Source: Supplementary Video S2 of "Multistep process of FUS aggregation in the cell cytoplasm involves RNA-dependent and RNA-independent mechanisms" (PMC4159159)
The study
FUS is linked to neurodegenerative diseases such as amyotrophic lateral sclerosis. The authors express FUS variants that mislocalise to the cytoplasm in cultured cells, and examine the structures they form and how these respond to stress or reduced transcription.

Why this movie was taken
It tests acute oxidative stress on cells that already contain small cytoplasmic FUS granules. COS7 cells were transfected with GFP-tagged FUS R522G, a variant with a mutated nuclear localisation signal; green shows this protein. At 24 h after transfection, medium containing sodium arsenite (0.5 mM) was added and live cells were filmed by confocal microscopy. Single panel, one channel. The printed clock (h:min:s) runs from 0:00:00 to 1:44:22 over about 100 frames, so roughly 1 min per frame (the methods state 5 or 8 min intervals; this mismatch is unexplained). No scale bar; pixel size not given.

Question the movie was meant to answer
What happens, if anything, to the number, size, shape and position of pre-existing cytoplasmic FUS granules during arsenite stress, and when?

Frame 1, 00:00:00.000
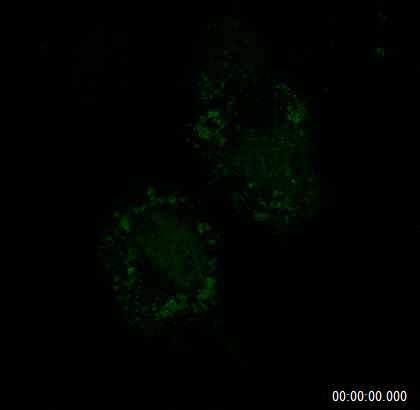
These two COS7 cells are holding a nuclear RNA-binding protein in the wrong compartment. FUS normally shuttles but is mostly nuclear, because the import receptor transportin grips its C-terminal PY-type localisation signal. R522G weakens that grip, so FUS builds up in the cytoplasm, where its low-complexity and RNA-binding regions can draw it into assemblies with RNA and other proteins.

At clock zero, GFP-FUS R522G is already gathered in many small cytoplasmic granules, crowded into irregular clusters around a smooth, dimmer central area in each cell. That area is probably the nucleus, which suggests that some import persists, although no nuclear marker confirms it. The granules are patchily distributed, leaving granule-poor stretches of cytoplasm, and few look like large, rounded bodies.

Arsenite is the challenge. In other work, oxidative stress activates the kinase HRI, which phosphorylates eIF2α; translation initiation stalls, ribosomes run off, and the exposed mRNAs condense with proteins into stress granules within tens of minutes. The film asks whether the existing FUS granules dissolve, persist, or grow and merge into such bodies. This frame is the baseline: the clustering predates any visible response, and GFP-FUS alone cannot show whether these granules contain stress-granule proteins.

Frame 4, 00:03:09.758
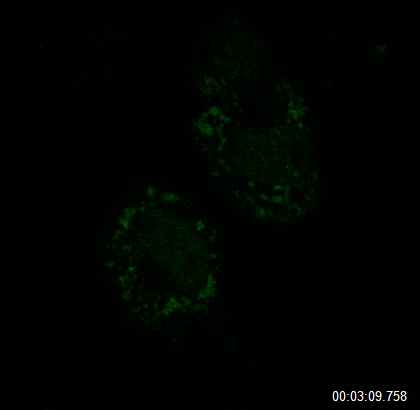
The granules are already rearranging locally, though the cells have not yet made an obvious switch to large stress bodies. In the lower cell, a split pair of FUS granules beside the presumed nucleus draws into one compact spot within the first minute and stays that way. Along the same cell's upper rim, several small granules now read as a short, elongated patch, and the fine grains on its outer side look sparser and coarser. The larger clusters in both cells keep their places, so FUS has neither dispersed nor been swept toward one site.

Neighbouring granules are probably colliding and adhering or fusing, but drift through the confocal plane could also merge spots or drop fine grains from view. The presumed nuclei have dimmed by about a quarter, and the granules' summed signal has fallen too. A change of focus or bleaching explains this joint loss better than FUS leaving the nucleus for the granules. It is early for full translational arrest, and granules may meet this way without stress; with no pre-arsenite frames, the cause stays open.

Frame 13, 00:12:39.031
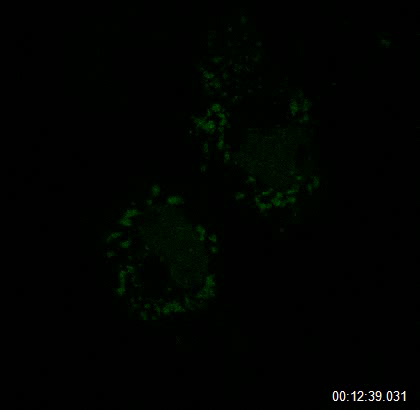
The FUS granules are now coarsening: small neighbours are being consolidated into fewer, more discrete bodies, without general dissolution. The change is gradual and clearest after about six minutes. Fine grains between clusters thin out along the lower cell's left flank, leaving separated chunks, while the upper cell's lower granules draw into a tighter, chain-like group closer to the presumed nucleus. In that cell's faint upper extension, fine haze gives way to scattered distinct spots, which bleaching alone would not produce.

This is early for arsenite's block of initiation. In the study's companion film of granule-free R522G cells given arsenite, FUS granules begin to appear only at about 17–23 minutes. If the two clocks start alike, this first coarsening either precedes widespread mRNA release or shows that ready-made granules need less of it. Collision and adhesion, or loss of small granules to larger ones, could both contribute. The presumed nuclei and the granules dimmed together until about six minutes and then levelled off, so a focal shift probably hides some grains. Merging is incomplete: two granules at the lower cell's upper rim stay separate, and bodies remain irregular. The earlier compact spot beside the nucleus is elongated and lobed again, so that pair may have adhered rather than fused.

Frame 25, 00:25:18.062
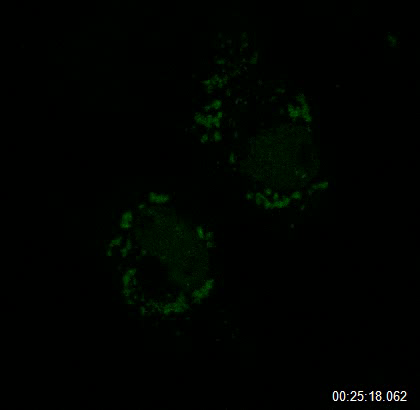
The FUS granules are now joining neighbour to neighbour into larger, irregular bodies, so consolidation has continued without dissolution. Distinct bodies in the upper cell fall from about 30 to 17 in this interval. The clearest single case is the lower cell's upper rim: the two granules still separate earlier close their gap between about 17 and 21 minutes, and by 23 minutes form one bar. It remains elongated at 25 minutes, suggesting sticky, gel-like contact or slow fusion rather than rapid liquid rounding.

In the upper cell, granules trailing below the left-hand cluster draw up toward it, leaving one behind near the presumed nucleus; the lower group links into a nearly continuous arc, and the loose patch at upper right compacts into a branched mass. These separate local gatherings argue against focal drift alone. Granule-free cells in the companion arsenite film begin to form FUS granules in this same window, so mRNA from stalled translation could now be bridging granules, while diffusion or microtubule-based movement, which stress-granule coalescence needs in other work [PMC3132543], may bring them together. Other work also finds that arsenite makes mutant-FUS granules coalesce into grainy, irregular assemblies [PMC6941233], so clustering without full fusion would fit these shapes.

Small grains persist in the upper extension. The presumed nuclear signal regains part of its early loss as the bodies brighten, so that dip was probably focal, and there is no obvious drain of nuclear FUS into the granules.

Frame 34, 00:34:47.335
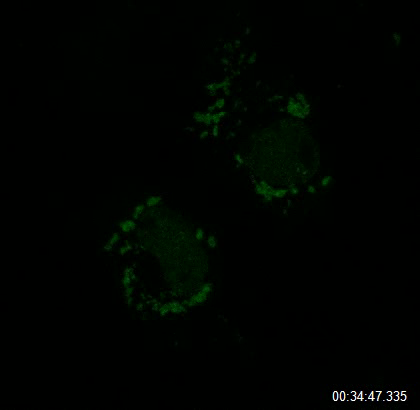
The FUS bodies are now compacting as well as joining, as expected of cohesive material that relaxes slowly. In the upper cell, the branched mass above the presumed nucleus pulls in its arms and is a dense, roundish but lumpy body by about 33 minutes. Below the nucleus, the beaded end of the arc collapses into one clump between about 28 and 31 minutes. That clump and the lone granule at the left both end up nearer the nuclear edge, through inward transport or contraction of the cell.

In the lower cell, two small granules on the right flank become one compact body beside its still-separate neighbour, and the gap between the lower patches nearly closes. Consolidation is not uniform: the upper-rim bar shortens as the small spot beside it enlarges, which could mean partial splitting or tilting in the focal plane, and the upper cell's lower-right bar gives way to separate spots. Stalled translation probably still favours RNA-bridged adhesion, but contacts appear reversible or incomplete.

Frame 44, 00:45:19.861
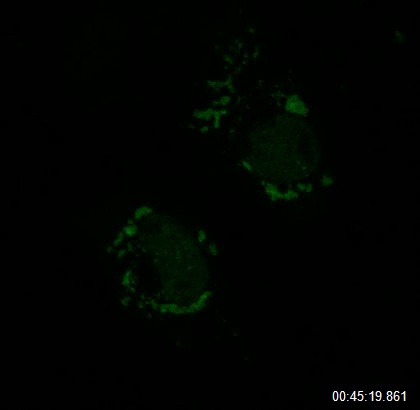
The FUS bodies are still joining, but many now settle into elongated shapes that follow the nuclear edge instead of rounding up. In the lower cell, the gap between the two basal patches closes by about 37 minutes, and they thin into one continuous crescent along the presumed nucleus. At the upper rim, the bar and its neighbouring spot link up between about 37 and 40 minutes, then shorten into a thicker body. This rejoining supports the earlier idea of reversible or incomplete contacts.

In the upper cell, the mass above the nucleus loses its lumps and becomes smoother, so its material can still relax slowly. Elsewhere the lower clump stretches into a bent bar, and a granule joins the left cluster as a side branch. Crowding against the nucleus, or cytoskeletal tethering, probably shapes these bodies as much as surface tension does.

The pair on the lower cell's right flank stays separate despite lying close, so proximity alone is not enough for fusion. Central FUS signal persists.

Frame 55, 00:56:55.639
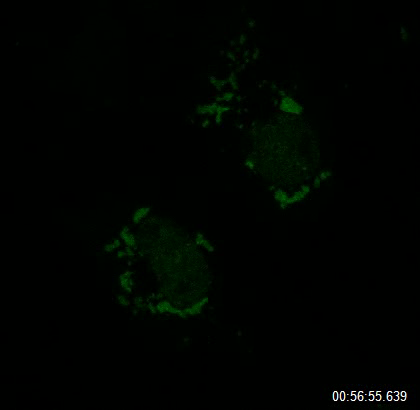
The FUS bodies are still joining, but they now hold irregular shapes for many minutes, so adhesion is outpacing relaxation. The lower cell's right-flank pair, still separate at about 49 minutes, touches by about 51 and is one oblique bar by 53. This shows that the earlier gap was a delay rather than a lasting barrier: these granules probably had to be brought into contact by diffusion or transport, or to overcome a tether.

Below the upper cell's nucleus, the bent bar takes in the small spots at its right end by about 53–55 minutes, forming a continuous V along the nuclear edge. Not every contact lasts: the lower cell's upper-rim bar stretches down to touch the body below it at about 50–52 minutes, then comes away by 54 as a separate, straight rod.

The T-shaped cluster beside the upper nucleus barely changes form, and the once-smooth mass above the nucleus becomes angular rather than rounder. That favours a viscous or gel-like material, a cluster of adhering granules, or outside constraint, though cell movement could deform it too. Small grains persist in the upper extension, so FUS consolidation remains local.

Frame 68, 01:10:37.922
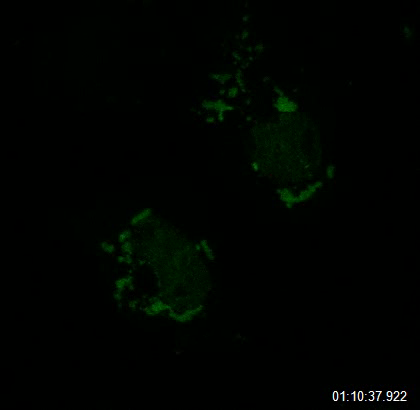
The FUS bodies are now being reshaped more than enlarged, with joining and parting happening side by side. In the upper cell, the V below the nucleus lengthens along the nuclear edge and, by about 61 minutes, takes in the nearest granule at its right end. The outer pair beyond it stays apart from the V but draws together into one compact granule by about 65–66 minutes. The mass above the nucleus gains a tail from small neighbouring granules.

The lower cell shows the opposite trend. From about 59 minutes its basal crescent kinks, and by 63 it has a narrow neck between two lobes. The right-flank bar sheds or uncovers a small inner spot by 66 minutes, and an upper-left body resolves into two granules. Focal tilt could exaggerate these gaps, but liquid droplets without external force would not be expected to stretch and neck this way. Cytoskeletal pulling or nuclear movement is probably deforming weakly joined, gel-like or clustered bodies.

One outer bar on the left rounds up, so some relaxation remains possible. Still, FUS neither dissolves nor gathers into one aggregate.

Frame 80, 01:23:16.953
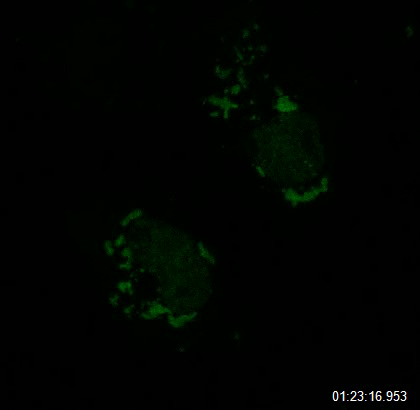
The FUS bodies are still exchanging contacts with their neighbours, and their overall consolidation has slowed. In the upper cell, the outer granule that had stayed apart joins the V below the nucleus by about 75 minutes, making a hook along the nuclear edge that keeps its form. In the lower cell, the small inner spot on the right flank is absorbed into its bar by about 77 minutes, so the separation noted earlier was temporary.

Two left-flank granules link into a C-shaped body, while a longer patch below them contracts and leaves a detached piece behind. The basal crescent keeps its narrow neck, but its right lobe shortens and thickens, as if tension had eased or the lobe were relaxing slowly.

The outer left body that had rounded up is elongated again, and the lone granule beside the upper nucleus lengthens along its edge, though either could be turning in the focal plane. This weakens the earlier evidence for relaxation, and probably reflects soft, adhesive material shaped by nuclear crowding and cytoskeletal forces. Small grains in the upper extension still persist.

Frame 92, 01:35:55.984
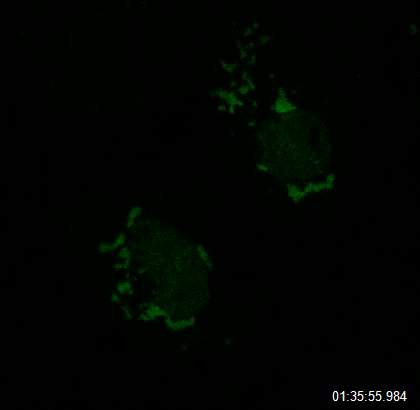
The FUS bodies have reached a slow phase, in which new joins are few and existing bodies mostly bend or turn. The clearest join is on the lower cell's left flank, where the outermost body and its inner neighbour touch by about 87–89 minutes, form one oblique bar, and do not round up in the next seven. In the upper cell, a compact granule and a slender bar beside the branched cluster meet by about 94 minutes and form an L. The lower cell's upper-rim bar pinches near one end, then swings to point down the nuclear edge at roughly the same length.

In the upper cell, the hook below the nucleus stays continuous but becomes kinked and thinner in the middle, while the mass above it sharpens into a triangle with a tail. Such angular forms fit soft, gel-like material or clusters of adhering granules, probably shaped by nuclear contact and cytoskeletal forces.

The lower cell's basal right lobe has lengthened and thinned slightly again, so its earlier thickening was not lasting relaxation. Yet the narrow neck still connects the lobes. Small bodies in the upper extension persist, showing neither dissolution nor cell-wide collection of FUS.

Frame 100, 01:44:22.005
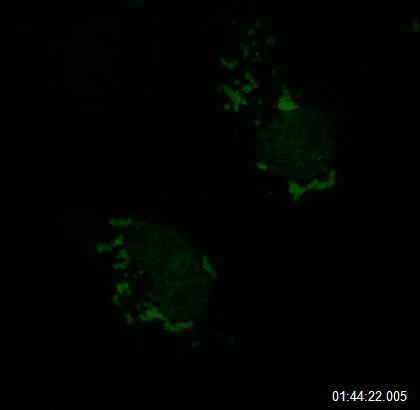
The FUS bodies end the film in the slow phase, reorienting and bending with no lasting new joins. The lower cell's upper-rim bar swings from steeply oblique to nearly flat, arching at about 99–100 minutes and straightening by 103. It stays in one piece at roughly the same length, as a cohesive body would if cytoskeletal forces or cell movement turned it. Its neighbours hardly turn, so the force is probably local.

The oblique left-flank bar joined earlier thins at its middle until, by about 100 minutes, it is almost two bodies again, so that contact was weak. Lower on the same flank, two small bodies touch at about 98–100 minutes and then draw apart. The upper cell's hook turns up more sharply at its outer end but stays continuous, and the triangular mass above the nucleus persists.

Since about 13 minutes the distinct FUS bodies have fallen from roughly 47 to 20 across the two cells and about doubled in mean area, mostly within the first hour, without dissolving or gathering at one site. Their summed FUS signal has not grown relative to the nucleus, so this is mainly consolidation rather than large new recruitment. Arsenite-stalled translation probably contributed, but without an untreated control or stress-granule marker, neither the cause nor the bodies' identity is settled here.

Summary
FUS R522G evades efficient nuclear import and collects in cytoplasmic granules, while the persistent central signal, probably nuclear, suggests that some import remains. In other work, arsenite blocks translation initiation and releases mRNA that condenses with RNA-binding proteins, which probably gives FUS granules more RNA to bridge them.

At 0 min the granules are small, numerous and already clustered. Nuclei and granules dim together until about 6 min and later recover, so part of the early thinning of fine grains is probably focal. Some neighbours join within 3 min, and by 25 min separate clusters have coarsened into chunks, bars and arcs. Distinct bodies fall from about 47 at 13 min to 36 at 25, 28 at 45 and 22 at 57 min, with the lower cell's basal patches becoming one crescent by about 37–39 min. Some contacts part and rejoin, so joining is not always complete fusion.

After about an hour, occasional joins continue (a hook forms below the upper nucleus by about 75 min), but bending, necking and turning dominate. About 20 angular or elongated bodies remain at 104 min. Other work describes FUS assemblies in stressed cells as grainy clusters of granules [PMC6941233]; that, or soft, gel-like material under local force, would fit.

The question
Pre-existing FUS granules join into fewer, larger, irregular bodies without dissolving. Coarsening is visible by 12 min, clear by 25 min and largely established by 45–57 min; later frames show mainly reshaping and occasional joins. Mean body area about doubles after 13 min while summed FUS signal does not rise relative to the nucleus, so material is mostly consolidated. Bodies gather locally, many along the nuclear edge, rather than at one site.

The movie answers what happens and roughly when for these two cells, but only partly whether arsenite causes it. In the study's other films, granule-free cells given arsenite begin forming FUS granules at about 17–23 min, and one cell filmed without arsenite gathers granules into larger bodies over hours. Arsenite therefore probably speeds a process that can occur without it, and the earliest coarsening here may precede its main effect. Those cells started in different states and are not matched controls. This film has no pre-arsenite frames or stress-granule marker, and one confocal plane can hide or separate bodies. The clock mismatch also leaves absolute timing uncertain.

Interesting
1. Large FUS bodies lie along the nuclear edge as crescents and bars. They may wet or attach to perinuclear ER, or be squeezed or held there by cytoskeleton. The arrangement is clear; its cause is not. Image ER, microtubules and nuclear envelope in 3D, depolymerise microtubules, and use FRAP to measure fluidity.

2. In the upper cell's extension, fine haze becomes separate spots and then short bars, but these stay smaller than the bodies beside the nucleus. Thin cytoplasm may limit local FUS, RNA or encounters. I am fairly sure of the size difference, less so of the explanation. Track granules in 3D and relate growth to local FUS and RNA concentration and cell thickness.

3. The lower cell keeps a pocket beside its presumed nucleus that largely excludes FUS, with granules around it, and the pocket shrinks late in the film as the presumed nucleus spreads toward it. The cell filmed without arsenite has a similar dark pocket with bodies at its edge. It could be a vacuole, or a centrosome–Golgi region that granules do not enter, which would argue against aggresome-like collection; its identity is a guess. Nuclear spreading could also help bend the basal crescent. Co-image γ-tubulin, a Golgi marker and a membrane dye.

